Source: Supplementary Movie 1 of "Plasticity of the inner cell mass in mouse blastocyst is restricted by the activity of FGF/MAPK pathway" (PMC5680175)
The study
The authors remove the outer trophectoderm (TE) from mouse blastocysts of different ages by immunosurgery (antibody and complement lysis), culture the isolated inner cell masses (ICMs), and test which lineages their cells can form: TE, epiblast (EPI) or primitive endoderm (PE).

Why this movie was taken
It follows single cells in one ICM isolated from an E3.5 blastocyst (about 50-70 cells), cultured in vitro after TE removal. The embryo carries the Pdgfra-H2B-GFP reporter: histone H2B-GFP under control of the Pdgfra promoter, so green nuclei mark cells expressing this PE marker. Grey is transmitted light, showing the whole ICM. Single panel, apparently one confocal optical section. Methods give images every 20 min, with planes 2.5 µm apart, and about 24 h of recording; the file has 60 frames, with no printed clock or scale bar, so its exact time span is unsure.

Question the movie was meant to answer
Where are the reporter-expressing cells in the isolated ICM, and do their position, number or brightness change during culture?

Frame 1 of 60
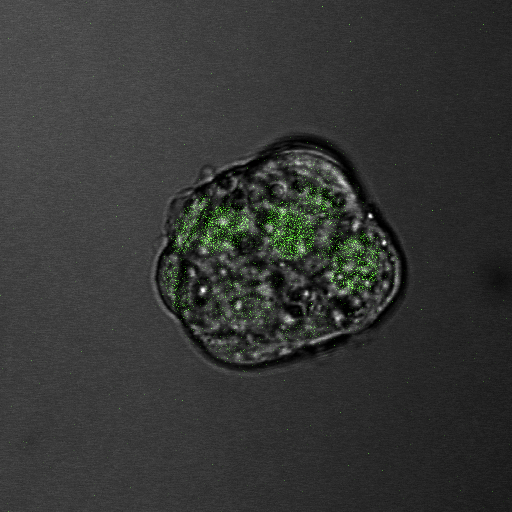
This inner cell mass (ICM) has just lost the trophectoderm that enclosed it, so its outer cells now face culture medium on one side and neighbours on the other. In intact E3.5 blastocysts, ICM cells are still resolving their fates: epiblast precursors make FGF4, which promotes the GATA6-driven primitive endoderm (PE) programme in neighbours, including *Pdgfra*. The two types start intermingled, then PE cells sort to the surface facing the blastocoel. Here that single cavity-facing surface is gone and the whole periphery is exposed, so the experiment asks whether the cells form PE outside, rebuild trophectoderm (outer-cell polarity normally lowers Hippo signalling and permits CDX2), or remain undecided.

At the start, the cells hold together as one compact, slightly lobed mass; small blebs on its surface may be remnants of lysed trophectoderm. Roughly half a dozen nuclei carry H2B-GFP at unequal levels. Some lie deep in the section, others against the margin, including a thin, weakly labelled one, and much of the lower region is barely labelled. *Pdgfra* reporter activity is therefore heterogeneous and not yet confined to the outside, consistent with unsorted precursors. H2B-GFP is stable, so it records past as well as current expression, and one section cannot count all the positive cells.

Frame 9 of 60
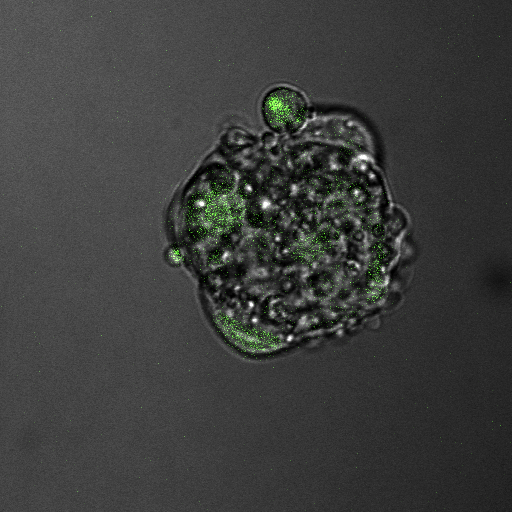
The ICM is reshaping its newly exposed surface and shedding at least one reporter-positive cell. It stays smooth and compact at first. Two labelled cells then bulge outward side by side, blebs and vesicles appear around the same region, and by now a small round body with concentrated H2B-GFP sits outside the mass, with a smaller labelled fragment elsewhere on the margin. This suggests extrusion of dying cells with condensed or fragmenting chromatin, though the bulging cells cannot be traced to these bodies with certainty. Surgical damage or elimination of poorly placed cells, as occurs in intact blastocysts, could explain it. The bright signal there probably reflects compacted histone, not stronger *Pdgfra* expression.

Meanwhile, elongated labelled nuclei line two parts of the margin, as if their cells are flattening along the free surface, while the deeper signal is fainter. That fits early outward sorting of PE-like cells, but the mass is shifting through one optical plane, and a rounded, labelled nucleus still lies inside the margin, so sorting is not established.

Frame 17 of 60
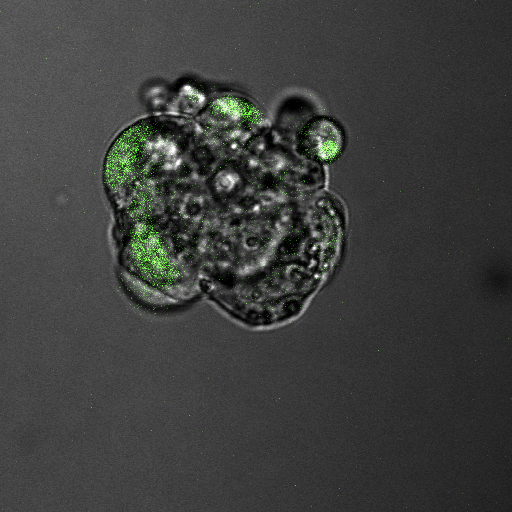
The reporter-positive cells are taking up surface positions along one side of the ICM, while the core is losing most of its label in this plane. The rounded labelled nucleus that lay just inside the margin is soon seen in a cell that domes outward, with more labelled nuclei behind it. Large labelled cells now occupy that flank, another caps the neighbouring surface, and a faint flattened one lies on the far side. Four to six deep labelled nuclei at the start have dwindled to none distinct here, which strengthens the case for outward sorting of PE-like cells. In other isolated ICMs, inner PE cells move outward, and an apical domain lowers their surface tension and holds them at the fluid interface (PMC11906357). Brighter nuclei suggest continuing *Pdgfra*-driven H2B-GFP accumulation, though the mass is also turning, which could bring different cells into view.

The layer is incomplete: the lobe next to the labelled flank has an almost unlabelled surface. Cell loss continues: a body with very bright, compact label appears beside the flank, and by the last frame a rounded body outside holds compact H2B-GFP at one pole, as expected of condensed chromatin. Some *Pdgfra*-expressing cells are probably dying rather than joining the surface.

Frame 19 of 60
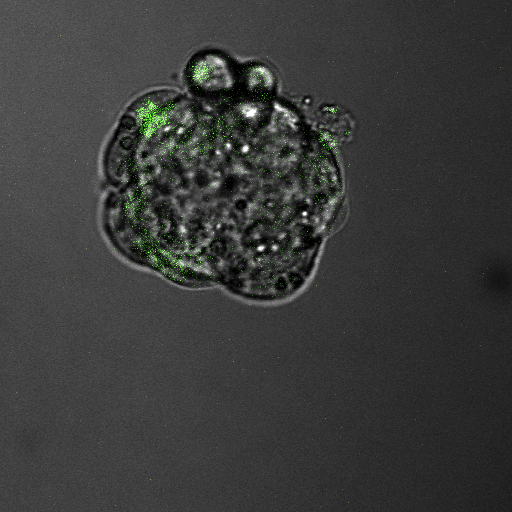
The ICM is compacting again while continuing to lose cells from its surface. Its outline is rounder and its deep furrows shallower, as expected if cortical tension and cell adhesion are drawing neighbours together. The labelled cell that capped one surface may not have settled there: two labelled cells bulge from that region, then appear as separate, rounded, refractile bodies, probably being extruded, though tracing is uncertain. Nearby, where the body with compact H2B-GFP sat, there is now granular debris with labelled scraps, suggesting that a dying cell ruptured.

Along the flank, reporter-positive nuclei still follow the periphery, but they look thinner and fainter, with a clear, vacuole-containing rim outside them. That rim could be their own apical cytoplasm or unlabelled cells covering them. Such rapid dimming of stable H2B-GFP more likely reflects cells turning out of the plane than *Pdgfra* switching off. One nucleus has become compact and irregular; its chromatin may be condensing for mitosis or death, or the section may be cutting its edge.

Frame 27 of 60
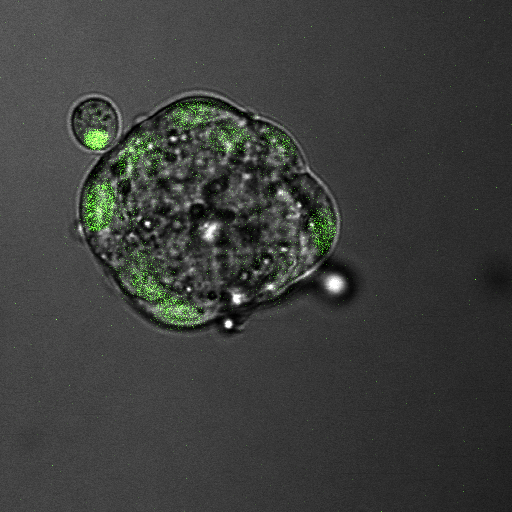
The reporter-positive cells now form a much more continuous outer layer around a core with little label. Labelled nuclei sit beneath most of the free surface, including stretches that were bare before, and several are oval or elongated along the margin, as expected of PE-like cells spreading into an epithelium. The margin's signal roughly doubles over this interval while the core's hardly changes. Because the core had already lost most of its label, this gain is not matched by cells leaving it in this plane. It could come from outer cells switching on or raising *Pdgfra*, from labelled cells arriving from other depths, or from turning of the mass. Sorting therefore explains the earlier emptying of the core better than this later filling of the surface. A few weaker nuclei still lie slightly deeper, and part of the margin remains unlabelled, so the layer is incomplete in this section.

Flank nuclei quickly became bright again, supporting rotation rather than *Pdgfra* shutdown as the cause of the earlier dimming. Some now lie directly beneath the outer membrane, so the clear rim was probably their own cytoplasm.

The shed cells lose contact with the ICM: one shrivelled, and a detached, vacuolated cell now carries compact H2B-GFP at one pole, consistent with death.

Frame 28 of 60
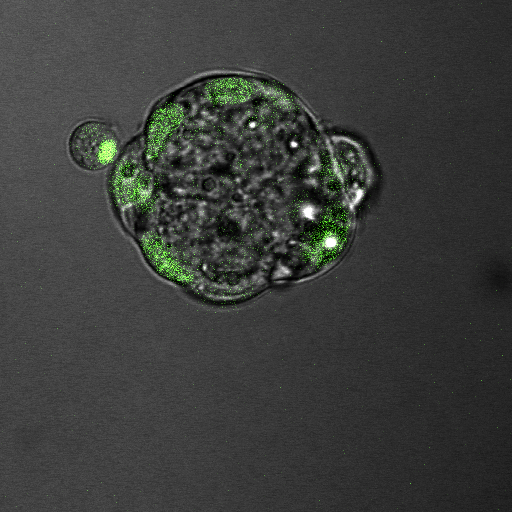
The reporter-positive cells keep their peripheral arrangement while the ICM shifts and tilts. Five main labelled regions ring an almost unlabelled core, and most match the earlier order around the margin, so these are probably largely the same cells. Seeing the same inside-outside pattern in what seems a slightly different section argues for a real shell of PE-like cells. The upper flank nucleus, previously diffuse and deeper, now looks elongated and closer to the surface. This could reflect continued spreading or just the new plane.

The layer is not yet smooth. One labelled cell domes outward between furrows, with a dark vacuole-like space beside or within its signal, and the lowest lobe has lost its labelled nucleus, leaving thin curved membranes. Such abrupt loss of stable H2B-GFP is better explained by movement out of plane than by *Pdgfra* switching off. On the opposite side, a nearly unlabelled, blebby cell protrudes; it may be extruding, or a previously shed cell may have come into view.

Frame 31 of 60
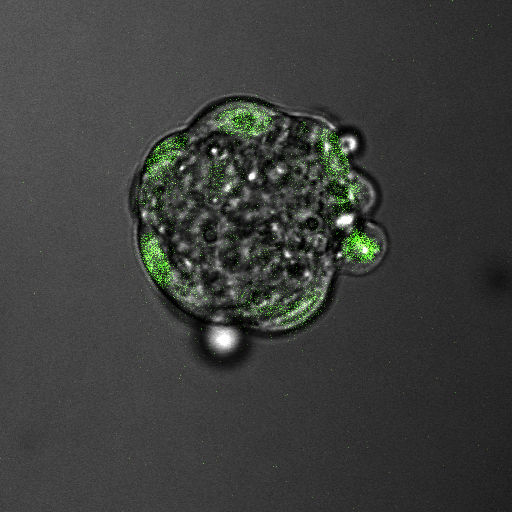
The reporter-positive shell holds while its cells repeatedly bulge and flatten, so the new surface layer is still mechanically active. The domed flank cell and the blebby cell opposite protrude at first, then the whole outline smooths and labelled nuclei lie flat along both sides. If these are the same cells, they were drawn back into the layer, probably by adhesion and cortical tension, which weakens my suggestion that the blebby cell was extruding. The lowest lobe quickly regains its labelled nucleus, supporting movement through the plane rather than *Pdgfra* shutdown.

By the last frame, a labelled cell beside the refractile granules has abruptly rounded outward, with bright, compact, irregular H2B-GFP surrounded by clear cytoplasm. Its chromatin may be condensing for mitosis or death; blebs and small bodies nearby lean toward extrusion, but separation into daughters or detachment would be needed to decide. A faint labelled patch remains deeper, so the core is not fully reporter-negative.

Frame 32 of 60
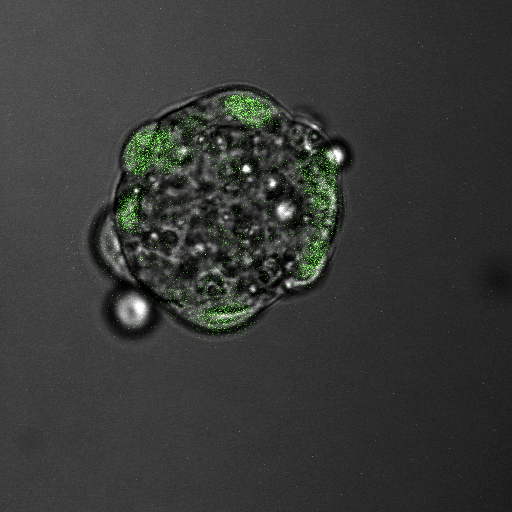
The reporter-positive layer closes up along the flank where a cell had rounded outward, so that flank now looks more like an epithelium. The protruding cell with compact H2B-GFP is gone, and a smooth, elongated labelled band lies beneath that margin, with more diffuse signal and a small ledge at its lower end. No separate labelled body appears beside it, which weakens my leaning toward extrusion. The cell may have respread as its chromatin decondensed, perhaps after mitosis. Daughters cannot be identified, however, and the cell could simply have left the plane.

Several peripheral nuclei and the attached debris shift clockwise, so the ICM has probably turned and tilted. The surface pattern survives this: labelled nuclei occupy all sides while the core remains mostly reporter-poor, supporting a shell rather than a patch. The shoulder opposite the closed flank carries a broader labelled area extending inward, perhaps overlapping or newly sectioned nuclei. A clear, unlabelled bulge lies outside the layer nearby, possibly a blister or a loosely attached cell.

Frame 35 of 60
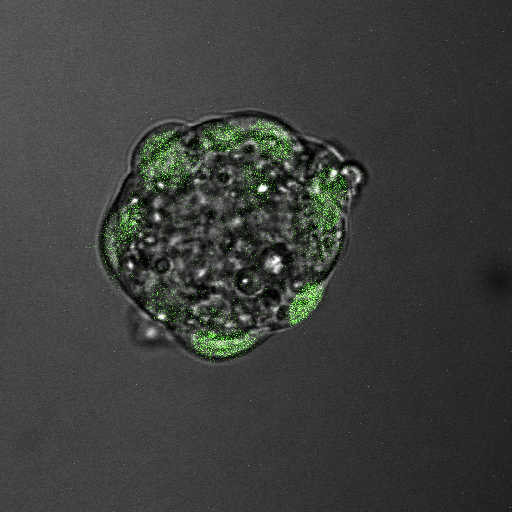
The reporter-positive cells hold their surface positions, and the outer layer now looks like separate, closely spaced PE-like cells. The flank's continuous labelled band resolves into a broad upper nucleus and a compact oval one, which lies flat beneath the outer membrane at the lower corner beside another elongated nucleus. The oval nucleus brightens within one frame, too fast for H2B-GFP synthesis alone, so it probably moved into the plane. The paired labelled nuclei at the top appear, merge to one and reappear; that reversal argues for shifting focus, not division.

The clear bulge I called a blister or loosely attached cell no longer stands out, and the margin there is smooth over weak label. It may be a thin, spreading cell joining the layer, or it may have left the section.

The core remains mostly reporter-poor, with a faint deep patch persisting. Vacuole-like spheres there, some holding refractile granules, could be engulfed remnants of dead cells, but nothing here marks them as such.

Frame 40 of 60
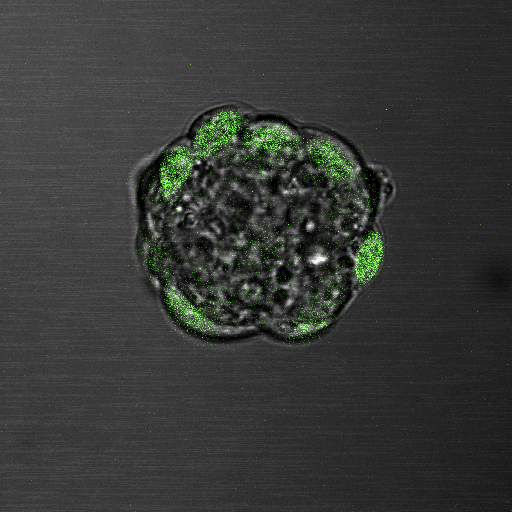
The reporter-positive cells now sit as a ring of discrete surface cells, the clearest inside-outside separation so far. Broad, diffuse patches resolve into compact ovals, mostly lying along the margin, as expected of PE-like cells occupying an epithelial layer. The deep labelled patch I noted as persisting is no longer distinct, so either its cell reached the surface or it left the plane.

The whole ICM is turning clockwise: the lowest nucleus moves toward the lower left flank, and the nucleus on that flank moves up toward the top. Their order around the periphery is largely kept, so neighbours are probably travelling together rather than exchanging places. Brighter nuclei may partly reflect more H2B-GFP, but the lower-right nucleus fades sharply at the end, again pointing to movement through focus.

The layer is not yet smooth. Upper cells dome between furrows, one flank cell bulges and a cleft separates the two lowest cells, suggesting incomplete spreading or uneven cortical tension. One stretch of the opposite flank remains weakly labelled. No clear division or new extrusion appears.

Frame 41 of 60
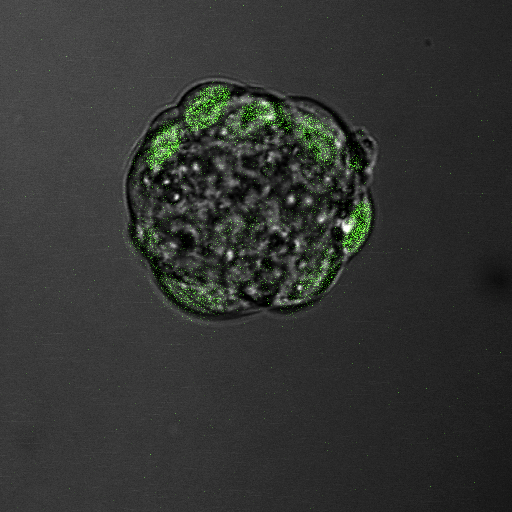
The reporter-positive shell holds while the ICM drifts as a whole and probably tilts slightly. The main labelled nuclei keep their order around the margin and move together, so neighbours are being carried along rather than exchanging places. The core's granules look different, suggesting a new section, yet it remains reporter-poor. The inside-outside arrangement therefore survives another change of plane, as expected of a PE-like shell.

The two lowest labelled regions become broader and more diffuse, with signal now extending up the lower-right flank. One frame is too short for this to mean much change in stable H2B-GFP, so the cells are probably being cut at a different level. The flank cell that bulged out now sits under a smoother outer membrane, perhaps flattening into the layer.

A small, weak labelled patch beneath the attached blebs may be the edge of another surface nucleus. The opposite flank stays weakly labelled and the basal cleft persists, so the layer still looks uneven. No division or extrusion is evident.

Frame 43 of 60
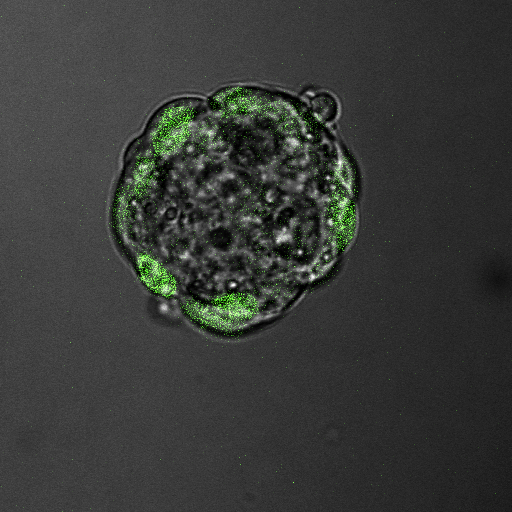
The reporter-positive cells keep their surface shell while the ICM turns again, now counterclockwise, reversing the earlier drift. The attached blebs, the right-flank nuclei, the lowest nuclei and the basal cleft all shift the same way around the margin. This fits neighbours being carried together, probably by passive rolling or settling, rather than individual cells migrating.

The flank stretch I had called weakly labelled now carries a bright, compact oval nucleus flat beneath the outer membrane, with thin label above it. The faint nucleus there brightened within a frame, so it probably rolled into focus; the gap was at least partly one of sectioning. Meanwhile the right-flank nucleus dims as the one below it brightens, again more like a plane change than altered *Pdgfra* activity. The lowest region shows two overlapping intensities, perhaps two nuclei, but no division is visible.

The core stays reporter-poor. The cleft is shallower, yet upper cells still dome and the lower-right margin has little label. The attached blebs now include a clear, nearly unlabelled sphere, possibly a swelling cell remnant.

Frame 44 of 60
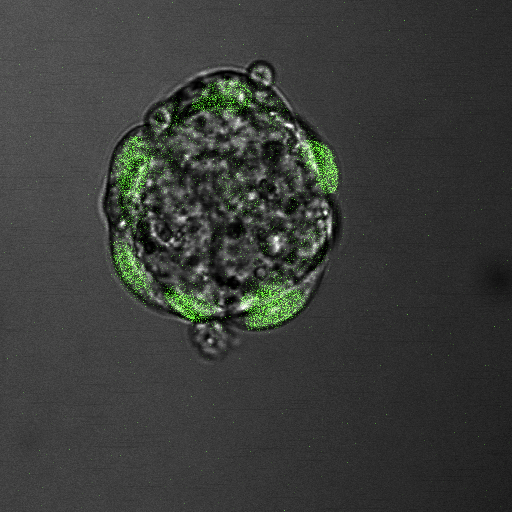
The reporter-positive cells keep their surface shell as the ICM continues to turn counterclockwise. The attached sphere, basal debris and main labelled nuclei shift by similar angles and keep their order around the margin, so the mass is probably rolling passively with its neighbours still in place.

The layer looks more epithelial. The cell that domed most prominently now seems to lie flatter, its label stretched along the margin, and a curved boundary separates much of the labelled layer from the reporter-poor core. Adhesion and spreading could produce this, although a new section would also change these profiles. The weak flank label below that cell becomes a distinct oval within one frame, more likely through refocusing than new *Pdgfra* expression.

A poorly labelled gap persists, carried up the right flank, and the cleft beside the debris remains. A small clear sphere now sits in an upper furrow, of unknown origin. The attached sphere has not enlarged, so my suggestion of swelling gains no support.

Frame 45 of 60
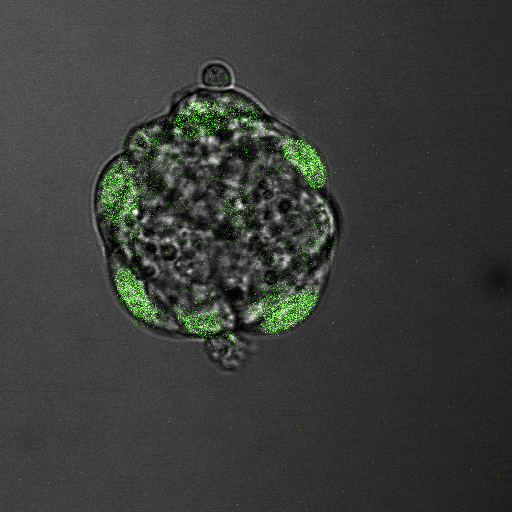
The reporter-positive shell stays outside as the ICM keeps rolling counterclockwise, but its upper surface becomes lumpier again. The main labelled nuclei turn with the attached debris and keep their order around a reporter-poor core, so neighbours are still being carried together. The upper flank cell, which I described as flattening, now has a shorter, more diffuse labelled profile beneath an outward-domed membrane. That flattening was therefore transient or a sectioning effect, and the surface layer is not steadily smoothing.

The top cells also rise between furrows, with a weakly labelled shoulder where the small sphere sat. Uneven cortical tension could cause this, as could tilting. The lower-left nucleus brightens while its neighbour beside the basal cleft dims, again favouring a plane shift over *Pdgfra* changes. The attached sphere looks somewhat larger and clearer, perhaps swelling or just cut nearer its equator. The right-flank gap remains, so a poorly labelled cell may reach the surface there.

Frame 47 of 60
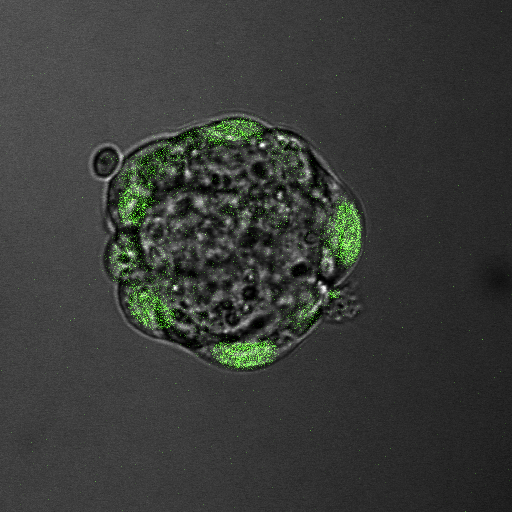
The reporter-positive cells keep their places in the shell through the largest roll yet. The ICM barely turns at first, then swings roughly an eighth of a turn counterclockwise in one frame. Nuclei, debris, basal cleft and the poorly labelled gap all travel together in unchanged order. Neighbours are therefore still attached, and such an abrupt turn of the whole mass is more likely passive rolling than coordinated migration. The gap moves with its cells, so it probably reflects a real weakly reporting surface cell.

The attached sphere lifts off on a thin stalk, becoming teardrop-shaped, then rounds up smaller against the surface. It behaves like a tethered bleb or cell remnant, and my swelling suggestion now looks wrong.

The weakly labelled shoulder still bulges between furrows, with vacuole-like structures inside. A narrow dark cleft now shows between the lowest labelled cell and the reporter-poor core, perhaps a boundary between layers or a small fluid space, though the new section could have exposed it. No division is evident.

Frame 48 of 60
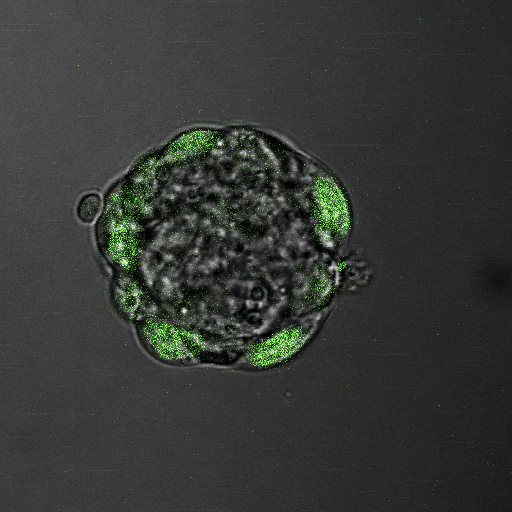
The reporter-positive shell stays intact as the ICM rolls counterclockwise by roughly another 20 degrees, less than the preceding swing. The main labelled nuclei, basal debris and tethered sphere turn together in the same order, so the surface cells remain attached to their neighbours and are probably being carried passively.

The boundary between the outer layer and the reporter-poor core is easier to follow: a curved contour runs inside the two lowest labelled cells, and another now underlies the poorly labelled gap near the top. That gap therefore probably holds a flattened surface cell whose nucleus is weakly reporting or out of plane, rather than exposed core. The dark space inside the lowest cell is less distinct, giving no support to an expanding fluid cavity.

The vacuole-containing shoulder bulges less, while the weakly labelled cell beside the debris has a rounder profile; a shifted section could explain both. No division or new extrusion is evident.

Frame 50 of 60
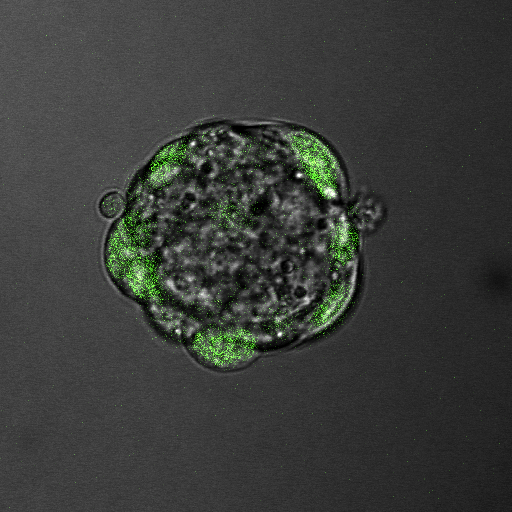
The reporter-positive cells remain a surface shell as the ICM keeps rolling counterclockwise, by about 17 degrees and then only 7. Nuclei, basal debris and the poorly labelled gap keep their order, so the surface cells are still holding their neighbours. The attached sphere, which had been carried round with the mass, now lags: it stays almost in place while the flank cells slide past it into a new furrow. Its tether is therefore probably loose or slipping, as expected of a bleb or cell remnant rather than a member of the layer.

The weak cell beside the debris becomes a brighter, narrower surface nucleus within one frame, probably by coming into focus. The next cell looks thinner and curved along the margin, as in a spreading epithelium, yet the lowest labelled cell domes outward between furrows, so tension still seems uneven.

A faint, diffuse labelled patch appears deep in the core. It could be an unsorted weak *Pdgfra*-expressing cell, or out-of-focus signal from the shell above or below. No division or extrusion is evident.

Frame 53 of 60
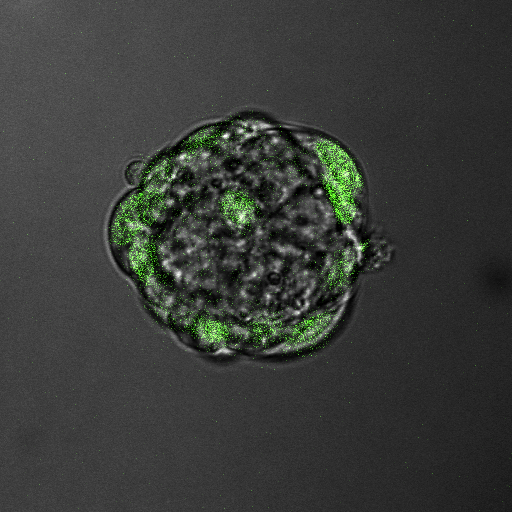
A reporter-positive cell probably remains inside the ICM, so sorting looks incomplete even this late. The deep patch I could not separate from out-of-focus shell signal stays diffuse at first, then becomes a compact, bright oval about the size of a surface nucleus, surrounded by reporter-poor cells. That sharpness favours a nucleus at this depth, either an unsorted PE-like cell or one with H2B-GFP left from earlier *Pdgfra* activity. Its peak signal nearly doubles in the last frame, which suggests it came into focus; chromatin compaction is possible, but new expression alone would be slower.

The surface shell persists while the ICM turns back clockwise by about 13 degrees, carrying its nuclei and debris in order. The tethered sphere shifts the same way, so it is not entirely free. The lowest domed cell's label becomes clumpy and irregular, then nearly vanishes as the cell flattens, and a smaller, compact nucleus follows. The weaker nucleus beside it need not be a new daughter, because a faint patch lay beside the domed cell before. Clumped chromatin leaves mitosis possible, but no mitotic figure or separation is visible, and a plane change is likelier. The top surface stays poorly labelled and bulges outward.

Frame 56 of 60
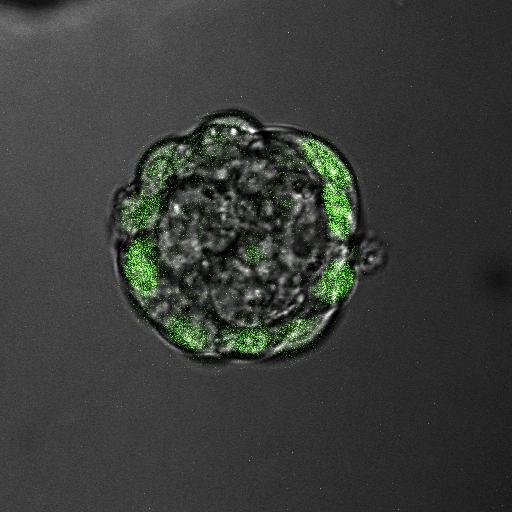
The reporter-positive cells now make up the most complete ring of distinct surface nuclei so far, around a core that is again mostly reporter-poor. In-plane rolling has nearly stopped, with the attached debris barely moving. The long right-flank label resolves into two abutting elongated nuclei, three nuclei line the base and a compact oval occupies the opposite flank. Most of these persist over several frames, as expected of neighbouring PE-like cells in an epithelium; refocusing probably separates their profiles, since no division is visible.

The bright deep nucleus disappears within one frame, leaving two weak patches, then one small patch near the centre. Stable H2B-GFP cannot fade that fast through *Pdgfra* shutdown, so the nucleus probably left the plane. The remnant could be its edge, another weak cell or a chromatin fragment, so whether that cell will sort outward stays open.

The upper cells still dome, deepening the furrows between them, so surface tension remains uneven. The tethered sphere has collapsed, detached or left focus.

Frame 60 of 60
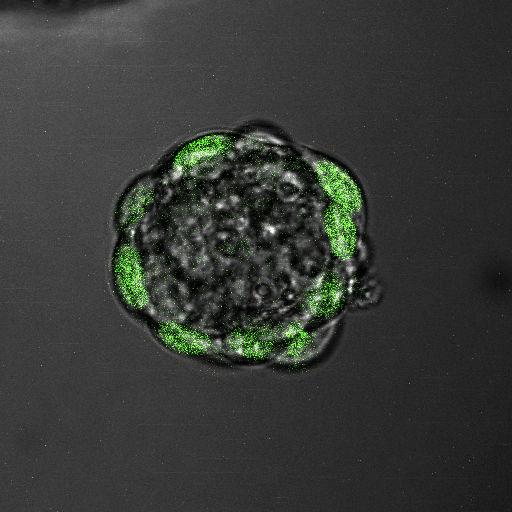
The reporter-positive cells end the movie as an almost complete PE-like shell around a reporter-poor core. About nine labelled nuclei line the margin in this section, against roughly half a dozen scattered ones at the start. The two domed upper cells flatten first, and their diffuse label then gathers over several frames into a bright, elongated nucleus beneath the membrane. This slower change leaves room for spreading and continued H2B-GFP accumulation, though refocusing could contribute. A short gap remains at the top under a clear, unlabelled bulge.

The deep patch stays weak and fades to near background, so this plane no longer shows a clear internal positive cell; the bright nucleus seen earlier was never followed to the surface. The basal nuclei merge and separate again without visible division, and a clear bulge appears beside them at the end.

Sorting, inner *Pdgfra* shutdown, outer activation and selective death could all build this pattern; without lineage markers, the core is not proven epiblast, nor TE excluded.

